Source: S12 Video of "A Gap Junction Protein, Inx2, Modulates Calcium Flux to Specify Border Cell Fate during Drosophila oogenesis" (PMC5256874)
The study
The authors use Drosophila egg chambers, in which a layer of somatic follicle cells surrounds the germ line cells, to ask how communication between follicle cells relates to the specification of border cells, a small migratory group that arises from the anterior follicle cells and depends on JAK-STAT signalling.

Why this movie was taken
It is the JAK knockdown condition in a set of live calcium recordings. Genotype c306-Gal4; UAS-GCaMP6 / UAS-JAKRNAi: the c306 driver, strongly active in anterior follicle cells, expresses both the calcium sensor GCaMP6 (green, brighter when free calcium rises) and RNAi against Janus kinase. Left panel: green over the Nomarski (transmitted light) image of the egg chamber; right panel: the green channel alone. Confocal imaging of a live, dissected egg chamber; the printed clock runs from 0 to 235 s, with a frame about every 5 s. Scale bar 20 µm.

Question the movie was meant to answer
When JAK is knocked down in the follicle cells, what does their calcium signal do over time, and in which cells?

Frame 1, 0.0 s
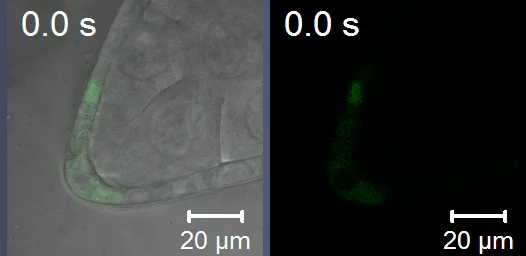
The egg chamber is a cyst of germ line cells wrapped in a single layer of somatic follicle cells. The large, round nuclei inside belong to nurse cells, and the follicle epithelium bends around them at what is probably the anterior tip. In normal chambers, a pair of polar cells at this pole secretes the ligand Unpaired, which activates JAK-STAT in neighbouring follicle cells and specifies the most strongly signalled as border cells. In other epithelia, calcium released from the ER, often through IP3 receptors, can spread to neighbours when gap junctions pass small messengers. Knocking down JAK in the cells that carry the sensor asks whether follicle cell calcium activity depends on this fate pathway or can run without it.

At the start, calcium signal is uneven among the follicle cells. One cell on the flank stands out from its dim neighbours, a group around the tip glows moderately, and the epithelium farther back is almost dark, as are the germ line cells, where the driver is not expected to act. The flank cell may be in a calcium transient, or it may simply carry more GCaMP6. Only a change over time can separate these, since c306 expression itself is graded and patchy.

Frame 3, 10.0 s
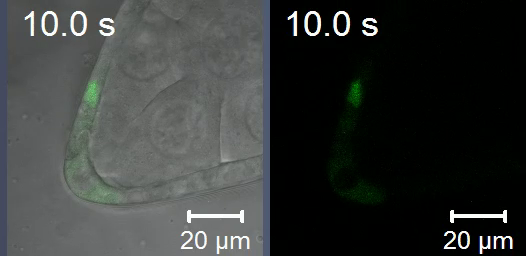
The bright flank follicle cell appears to be raising its cytosolic calcium. Its GCaMP6 signal grows steadily by about half over 10 s, while the cells on either side stay dim and the group at the tip holds level or fades slightly. GCaMP6 protein cannot accumulate this fast, so high expression alone does not explain the change. A small focus shift is unlikely too, because the tissue outline stays put and the other cells do not brighten with it.

A climb over several seconds fits slow release from the ER, probably through IP3 receptors and perhaps sustained by entry across the plasma membrane. The whole cell brightens without a visible front crossing it, though a frame every 5 s could miss one.

So far the rise stays within one cell. Any messenger passing to its neighbours has not triggered visible release there. If the rise continues, this cell can still make calcium signals under JAK RNAi, although the movie does not show how completely JAK was lost.

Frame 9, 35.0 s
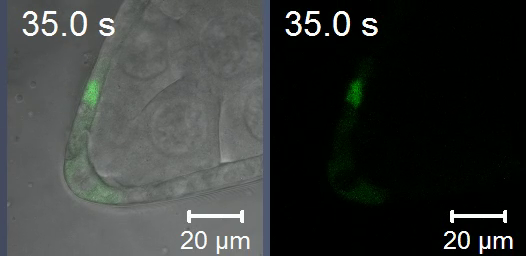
The flank follicle cell keeps raising its calcium rather than returning to rest. Its GCaMP6 signal climbs more slowly than at first, gaining about a fifth between 10 and 35 s, without reaching a plateau. So slow a climb suggests that ER release or calcium entry still slightly outpaces the pumps that clear calcium, though high sensor expression may add to its brightness.

The adjoining follicle cell on the side away from the tip now seems to join in. It was barely detectable at 10 s and brightens gradually, by more than half, through 35 s. The neighbour toward the tip does not rise, and the tip group holds level or dims slightly, which argues against a general gain in signal. IP3 or calcium passing through gap junctions could explain this delayed, one-sided rise, but so could independent release in the second cell. Its response is still weak, and no wave crosses the epithelium.

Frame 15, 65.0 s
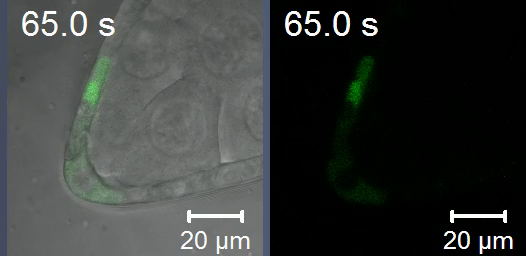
The follicle cell next to the flank cell, on the side away from the tip, fires its own calcium transient. Its weak rise continues through 50 s, reaching about twice its 10 s level, then its GCaMP6 signal nearly triples along its whole length by 55 s, peaks near 60 s and has eased slightly by 65 s. A slow ramp followed by a jump suggests that calcium or IP3 built up to a threshold for regenerative ER release, probably through IP3 receptors that calcium itself helps to open.

The flank cell also goes on climbing, takes a further small step up at 55 s as its neighbour fires, and peaks by 60 s at more than twice its starting signal. It has lost about a fifth of that by 65 s. IP3 slowly crossing gap junctions until the neighbour reached threshold could explain the lag, and calcium passing back could explain the flank cell's last step, but independent firing remains possible. The neighbour toward the tip shows no clear transient. The part of the tip group nearest the flank brightens weakly around 50 s, far too little to call firing. Strong activity therefore remains confined to two adjoining cells. Under JAK RNAi, at least some follicle cells can still start calcium transients.

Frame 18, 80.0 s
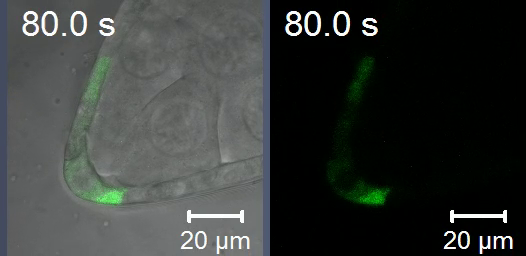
A third follicle cell fires, this time in the group at the tip, on the side opposite the flank pair. Its GCaMP6 signal is low through 70 s, rises by about half at 75 s, then jumps nearly fourfold by 80 s to make it the brightest cell. A small foot before a fast rise again fits regenerative ER release. The signal drops sharply at the cell's border with the next epithelial cell, but the adjoining tip cell on the inner side has already about doubled by 80 s, too far from the border for stray light to explain. The strong release is in one cell, and a weaker rise has begun in its neighbour.

Meanwhile the flank cell recovers, falling steadily from 65 to 80 s, and its partner fades more slowly. Calcium pumps returning calcium to the ER and out of the cell probably drive this. The fall also shows that much of the flank cell's early brightness was calcium, not just high sensor expression.

The follicle cells between the two sites stay dim, so no visible wave links them. Independent firing is the simpler reading, though a route through cells outside this optical section remains possible.

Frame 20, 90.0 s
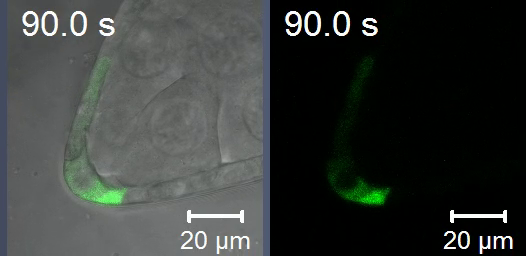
Calcium keeps rising in the tip cell beside the one that fired at 80 s. This neighbour's GCaMP6 signal nearly doubles again through 85 and 90 s, filling its body and the extension toward the germ line, while the first cell also climbs by about a third. Optical spill from the first cell would not produce so large a gain in the neighbour.

The order and contact fit IP3, or calcium itself, crossing gap junctions and prompting ER release next door, though a shared stimulus with different delays would look similar. The rim of the tip on the far side, beyond a rounded unlabelled area between the tip cells, also brightens to about half above its 65 s level. It rises more than the area between, so stray light alone does not explain it. A weak calcium rise probably reaches a third tip cell, unless a thin arm of the second cell curves round there. On the other side the epithelial cell stays dark, perhaps because it is poorly coupled or carries little sensor.

Both flank cells keep falling toward their dim neighbours' level. JAK RNAi therefore leaves these cells able both to raise calcium and to clear it.

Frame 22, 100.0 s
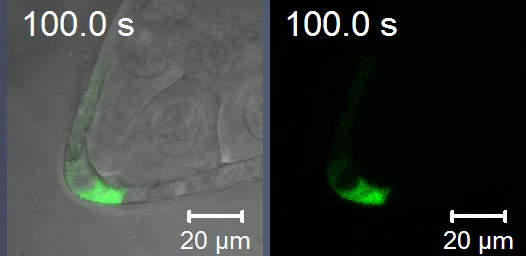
The second tip cell reaches a strong calcium response of its own, so two adjoining tip cells are now high together. Its GCaMP6 signal rises only slightly at 95 s, then by about a third across the cell body and inward extension by 100 s, reaching roughly two thirds of the first cell's brightness. The first cell also takes a smaller step up at 100 s, to its own peak about 20 s after firing. A small leak from next door would be unlikely to bring the second cell so high, so it probably adds its own ER release, with messenger from the first cell as a possible trigger. The matching steps suggest that the pair is coupled or shares a stimulus.

The response still stops at the border with the dark epithelial cell. The far side of the tip group holds its weak rise, about half above its earlier level, without firing strongly. Both flank cells, meanwhile, sink to a faint, nearly even level, probably close to rest. Their fall while the tip cells climb argues against a change in overall gain or focus, and shows that the two pairs are active at different times.

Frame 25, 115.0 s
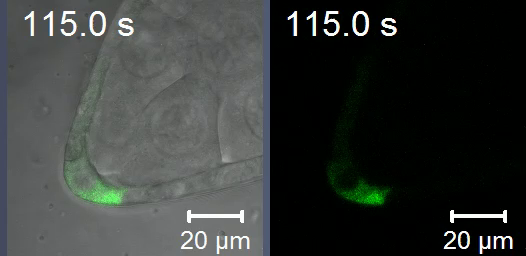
Both tip cells have passed their peak and are now clearing calcium. Their GCaMP6 signal falls gradually from 100 to 115 s. The second cell, with the inward extension, dims faster, losing about 40% against under 30% in the cell that fired first, which stays the brighter of the two. The second cell's high phase was therefore brief, whereas the first held calcium high for about 20 s before declining. ER release has probably slowed as IP3 is broken down or its receptors inactivate, letting pumps outpace it. GCaMP6's own calcium unbinding takes about a second or less (PMC5138832), so it cannot account for so slow a fall.

The flank cells stay faint and change far less, so bleaching or focus drift is unlikely to explain most of the drop. No other follicle cell fires strongly. The far side of the tip group keeps its weak elevation and is only beginning to ease, and the epithelial cell beyond the sharp border remains dark. The strong tip response has thus gone no further than two adjoining cells, with a faint rise beyond them on one side only.

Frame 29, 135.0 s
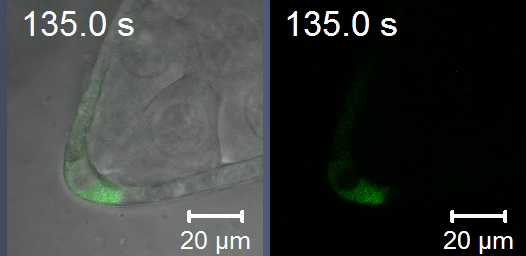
The tip pair is still recovering, and no new follicle cell fires. The cell that responded first loses about 40% of its GCaMP6 signal between 115 and 135 s. Its partner, with the inward extension, loses about 30% and seems to rebound briefly near 120 s, though focus shifts slightly around then. The first cell remains about one and a half times as bright as its partner, so the two draw only a little closer. If gap junctions pass messenger or calcium between them, exchange has not yet evened them out, unless the remaining difference is one of sensor level.

Both stay brighter than the rest of the tip group and the flank 35 s after their joint high. Either clearance is incomplete, with some release or entry continuing, or these cells carry more sensor; a later plateau or further fall would help separate these. The far side of the tip group eases slowly too. The flank cells stay faint without a second transient, so neither has fired again about 70 s after its recovery began.

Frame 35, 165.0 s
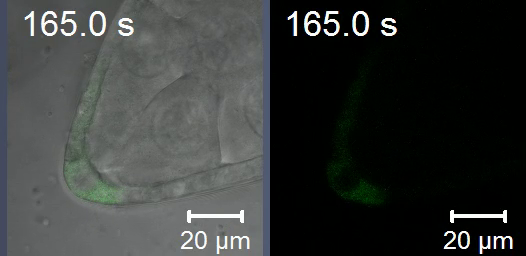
The tip pair completes most of its recovery, and every follicle cell in view is now quiet. GCaMP6 signal in the two cells falls gradually from 135 s, with smaller losses after about 155 s. The first cell falls further, so the two become nearly even only by 155 to 165 s, when they stand modestly above the rest of the tip group. Exchange through gap junctions could help even them out, but two cells independently pumping calcium back toward rest would look the same. This further fall answers the question I left open at 135 s: much of their excess was still calcium being cleared, not just extra sensor. The small difference that remains could be residual calcium or higher expression.

The decline has lasted about a minute since the pair's joint high, far slower than the first cell's jump. That asymmetry fits quick regenerative release followed by slow pumping, probably with some release or entry tapering off. The flank holds nearly steady and the rest of the tip group falls far less, so bleaching or focus drift is unlikely to explain the drop.

No cell fires in this interval, and the flank pair has stayed silent for about 100 s since its recovery began. Under JAK RNAi, activity here is intermittent and local.

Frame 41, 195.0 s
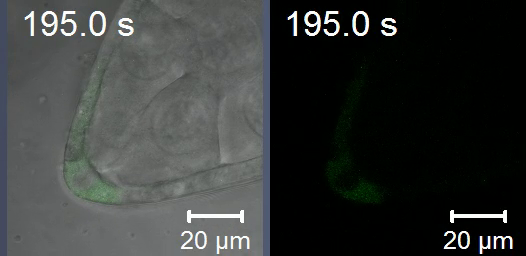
The follicle cells stay at rest: no cell fires between 165 and 195 s, and the tip pair finishes settling. GCaMP6 signal in these two cells slips only slightly further and is nearly level by the end, still a little above the rest of the tip group. The first cell is back at the level it had before it fired, and its partner is within about a third of its own. A levelling difference like this more likely reflects higher sensor expression or a higher resting calcium than unfinished clearance, which settles most of what I left open at 165 s. The slight dimming along the flank could include some bleaching, so I would not read it as a calcium change.

No new cell has joined since the tip response of 75 to 100 s, and the flank pair has not fired again about 130 s after its recovery began. Stores and IP3 are not measured here, so the cause of the silence is open; too little IP3 to trigger release is one guess. In this study's control recording one tip cell waited about 310 s between peaks, so a pause of this length is not unusual. The cells remain visible at baseline, so a new transient would be detectable.

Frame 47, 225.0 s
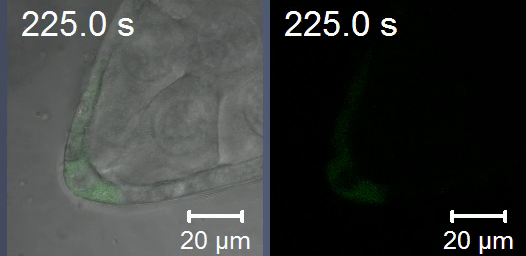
The follicle cells remain at rest: none fires between 195 and 225 s, and GCaMP6 signal along the flank and in the first tip cell varies only by flicker. The second tip cell dims by a further sixth, slowly, so its clearance may have had a small tail. The pair keeps a slight excess over the rest of the tip group, much as before it fired, which strengthens the reading that these cells carry more sensor or rest at slightly higher calcium.

The flank pair has now been silent for about 160 s since its recovery began, and the tip pair for about 125 s since its joint high. Each of the four cells therefore shows only one strong transient, so if they fire repeatedly, the interval is probably minutes long, set perhaps by slow IP3 build-up. The epithelium and nurse cells keep their outlines, so gross tissue collapse does not explain the quiet. A control chamber in this study also fires locally, cell by cell, with gaps of minutes, so this quiet is not by itself a sign of JAK loss. One chamber of each cannot show whether JAK RNAi makes firing rarer or limits its spread.

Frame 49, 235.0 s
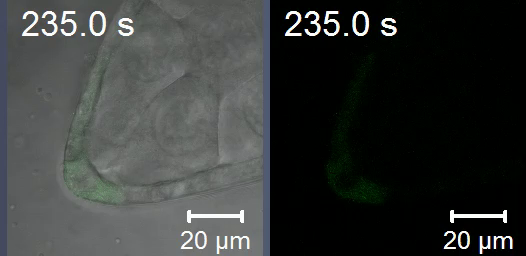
The follicle cells end the recording at rest, with no transient between 225 and 235 s. GCaMP6 signal becomes slightly clearer at the far end of the flank by 235 s, but the nurse cell and epithelial outlines shift slightly too, so a small focus change is more likely than a calcium rise. The tip pair stays near its settled level.

Over the whole movie, four follicle cells in two adjoining pairs each show one strong calcium elevation, though the first flank cell was already high at the start, and the far side of the tip group joins only weakly. Each strong response lasts tens of seconds, and none visibly crosses the epithelium. The release and clearance machinery therefore still works in cells carrying JAK RNAi, probably because it does not need full JAK activity, although residual JAK cannot be excluded. The delay within each pair is compatible with gap junction coupling but does not prove it. The study's control recording looks similar in kind, with local transients that include an adjoining pair. Border cell fate is not reported here, and judging whether knockdown alters firing rate or spread needs more egg chambers of both genotypes.

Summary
The egg chamber's follicle cells surround the germ line, and those expressing c306 carry both GCaMP6 and JAK RNAi. Their cytosolic calcium reflects a balance between release, probably from the ER through IP3 receptors, and clearance by pumps. One flank cell was already bright at 0 s and kept climbing, more than doubling its signal by its peak at 55 to 60 s. Its neighbour away from the tip ramped up weakly through 50 s, then fired abruptly at 55 to 60 s. Both recovered between about 65 and 105 s. A cell at the tip began to rise at 75 s and fired at 80 s, when the cell beside it had already doubled; both peaked at 100 s. The far side of the tip group rose weakly, by about half, over the same period. The tip pair cleared calcium slowly, became nearly even by 155 to 165 s and was nearly level by 195 s. No cell fired from then to 235 s. The pairs were active at different times, with no visible wave between them, so calcium activity was intermittent and local. Within each pair, gap junction messenger or independent firing could explain the delay.

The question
Partly answered. With JAK RNAi, four anterior follicle cells, an adjoining pair on the flank and one at the tip, each showed one strong calcium elevation lasting tens of seconds. The flank pair is clearest at 60 s, the tip pair at 100 s, and recovery at 165 and 235 s. Rises were sometimes abrupt, while recovery was slower. The control recording without RNAi looks alike in kind: over 360 s several anterior cells fire locally, some with a neighbour, and recover over tens of seconds to minutes. Calcium signalling therefore persists in these cells, which suggests it does not need full JAK activity. That fits later work placing Inx2-dependent calcium flux upstream of STAT (PMC8330916). The movie shows neither how much JAK remained nor which cells would have become border cells. With one chamber of each genotype and one optical section, it cannot show whether knockdown changes firing rate, amplitude or spread.

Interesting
1. Both strong responses involve two adjoining cells, the second peaking or firing after the first begins to rise. The control also has an adjoining pair firing about 5 s apart, so pairing is not special to JAK RNAi. Pairs may be preferentially coupled by gap junctions, or perhaps be sisters joined by ring canals; both are guesses and chance is possible. In wing discs, calcium spikes can likewise stay within local groups of neighbours (PMC5317010). Test with clonal labelling, photoactivated dye transfer, uncaged IP3 in one cell, and gap junction knockdown.

2. The tip response ends sharply at the next epithelial cell but extends weakly the other way, around a rounded unlabelled area (100 s). This could be a coupling boundary, but low c306 expression hiding a response is at least as likely. Test with a uniformly expressed sensor plus a constant red reporter.

3. Time courses differ: the first flank cell climbed for about a minute before falling, whereas its partner and the first tip cell made most of their rise within 5 s. Cells may differ in IP3 supply, calcium entry or pumping. In another recording of this study a phospholipase C inhibitor abolished the transients, which supports IP3 as the driver. I am moderately sure of the difference, though the flank cell's onset was missed. Test with faster, longer imaging while blocking IP3 receptors, SERCA or external calcium.

